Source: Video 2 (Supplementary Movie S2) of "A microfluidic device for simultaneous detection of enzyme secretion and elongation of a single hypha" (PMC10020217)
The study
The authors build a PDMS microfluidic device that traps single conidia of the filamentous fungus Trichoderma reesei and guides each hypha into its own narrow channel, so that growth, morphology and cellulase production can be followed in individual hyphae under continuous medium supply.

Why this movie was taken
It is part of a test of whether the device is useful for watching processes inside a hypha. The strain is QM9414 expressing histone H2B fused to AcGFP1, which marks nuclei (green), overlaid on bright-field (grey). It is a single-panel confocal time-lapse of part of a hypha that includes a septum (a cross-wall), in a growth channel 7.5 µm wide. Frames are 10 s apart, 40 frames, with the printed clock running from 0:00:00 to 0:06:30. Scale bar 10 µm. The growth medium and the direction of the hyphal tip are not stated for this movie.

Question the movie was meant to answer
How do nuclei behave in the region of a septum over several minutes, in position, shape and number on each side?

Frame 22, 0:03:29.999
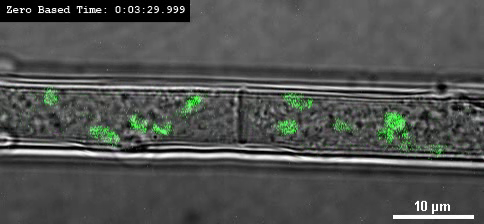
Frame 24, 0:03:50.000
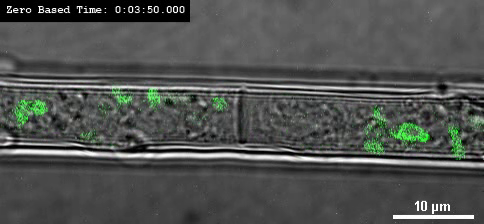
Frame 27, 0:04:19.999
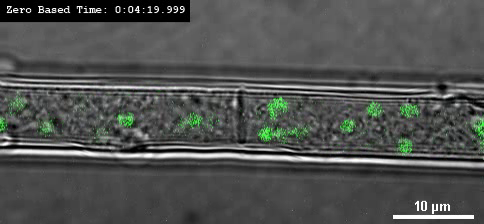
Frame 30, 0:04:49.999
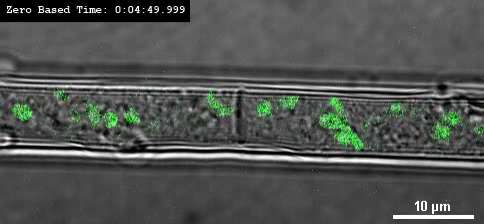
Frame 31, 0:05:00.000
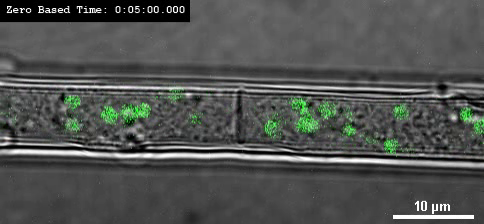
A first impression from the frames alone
A nucleus caught threading the septal pore, with the drawn-out end still leading after exit. Seen: at 250 s a bright H2B body narrows to a thread that crosses the septum near mid-width and ends in a small bead beyond it. At 260 s the body is gone. A compact signal lies about 3 µm beyond, with a faint trail about 5 µm long pointing away from the septum, so bulk is behind and the thin end is ahead. Inference: flow slows and spreads after leaving a pore, which should let a passive thread buckle or recoil. A thread that stays extended ahead of the body suggests a pull at its leading end, perhaps by microtubule motors, or very slow chromatin recoil. Against this, the trail may be a second or third nucleus in line, and identity across the 10 s gap is not certain.

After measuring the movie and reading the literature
Nuclei send a thin thread through septal pores
In a growing Trichoderma reesei hypha, nuclear material was twice seen crossing a cross-wall as a thin thread ahead of a bulky body still behind the wall, but the claim that the thread keeps leading after exit, and so must be pulled, is not supported by the frames.

What could not be tested comes first. The movies have no microtubule, spindle-pole or envelope marker, no drug and no fast volumes, so the cause of threading is open. The one available test of 'thin end still leads after exit' went against it.

The hypha carries many nuclei rightwards, toward the tip by the supplement's arrow, past one septum. At 250 s the reported event is real: an H2B-marked body on the upstream face narrows to a strand 0.6-0.7 µm wide at the wall and ends in a bead about 1.5 µm beyond. The body matches about three nuclei in signal and has two peaks, so it is probably a small queue. Of 10 frames with signal on the septum, only this one shows a thread across.

At 260 s a compact spot lies 3.2 µm past the wall with a tipward trail about 4.5 µm long. The trail is as wide as the spot, carries one and a half nuclei's worth of signal, has its own peak and lies 2 µm lower; another cluster is equally close. Nuclei in file explain it at least as well. Elongated signals beyond the septum have mixed skew, and nuclei just past the wall in frames 1 and 37 taper backwards.

Two other events support front-first threading. In frame 14 a thread about 4 µm long points at the septum from a body about 6 µm upstream. In Movie S1 a body stays upstream of a young septum while a thread reaches about 2.4, then 4-6, then 6-6.7 µm beyond it (frames 60-62). Against a simple reading, the tip reads shorter in frame 63, the upstream signal rises, and another nucleus overlaps the tip. In all, 2 crossings in 2 of 4 movies, at 2 of 5 septa; S3 had none and S4 was only sampled.

The force is untested. T. reesei pores are about 225 nm, mostly open and often crossed by microtubules, but tipward streaming also exists, and flow can straighten a thread whose rear is stuck. Pull and drag are about equally likely.

The source paper shows a nucleus crossing this septum (Fig. S3E) but not frames 26-27, and no mention of threads was found. The nearest known case is Neurospora male nuclei, stretched to 40 µm with the rear stuck at a septal pore; Podospora male nuclei need microtubules for this; Phytophthora nuclei stretch with the centrosome leading. What is left as new is only two examples in vegetative T. reesei.

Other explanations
1. Passive drag with the rear held at the pore: about 45% as the driving force. For: net tipward drift (broad, weak lag peak about 0.13 at 0 to +40 px per 10 s); streaming known in T. reesei apical cells; a rear-anchored thread stays straight in flow without motors. Against: frame 14 thread ahead of a body not at the wall.
2. Frame 27 trail = two or more nuclei in file after a grouped crossing: about 65% for frame 27. For: trail as wide as head, 1.5 nuclei of signal, own peak, 2-3 nuclei in frame 26; similar multi-peaked strings in frames 16 and 19. Against: skew 0.82 is the most asymmetric of all; nuclear signals vary about threefold, so counts are rough.
3. Frame 26 or S1 thread = chain of several nuclei: about 15%. For: thread carries about one nucleus's signal and has sub-peaks at x 237 and 252. Against: narrower than compact nuclei, continuous.
4. Scan distortion, frame averaging or blur: about 5%. Against: negligible mean shear, and stretch would not narrow the object. Scan time and averaging are not reported in the passages read.
5. Mitotic spindle or anaphase bridge: under 5%; neighbours look interphase.

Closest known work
NEAREST: PMC8509652 (opened, passages), Neurospora male nuclei in trichogynes. Same: elongate dramatically at septa, up to 40 µm, front inferred to be pulled while rear is stuck at the pore. Differs: sexual hypha, male nucleus.
PMC13556228 (opened, passages), Podospora male nuclei. Same: stretch through pores assumed about 200 nm, front on microtubule bundles; nocodazole abolishes stretching and migration. Differs: sexual trichogyne; vegetative nuclei described as compact.
PMC6775453 (opened, passages), Phytophthora. Same: stretched nuclei with leading centrosome, reduced by benomyl, beside passively dragged ones. Differs: oomycete, aseptate.
PMC12069525 (opened, passages), T. reesei septa: pores about 225 nm, open, microtubules through pores, tipward streaming; cites nuclei crossing septa, thought to be driven by streaming. No nuclear shape data in passages read.
PMC7600787 and PMC12456952 (opened, keyword passages only): nothing on nuclear shape at pores found.
LEFT AS NEW: two still-uncounted-in-print examples of front-first threading in vegetative T. reesei hyphae. The search covers open papers by title and abstract only, so older vegetative reports may exist.

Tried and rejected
Scan shear: no net slant. Saturation: none. Tracking by lag correlation: only a weak broad peak, so identity across 10 s cannot be recovered. Thin-end-leads rule by skew: mixed signs; enrichment beyond the septum goes at a higher threshold. Fluorescence conservation from frame 26 to 27: uninformative, several nuclei, one plane, display scaling. S1 upstream signal does not fall as downstream rises, against simple transfer. S1 left and lower septa: no clear leading thread in sampled frames. S3 septum: none.

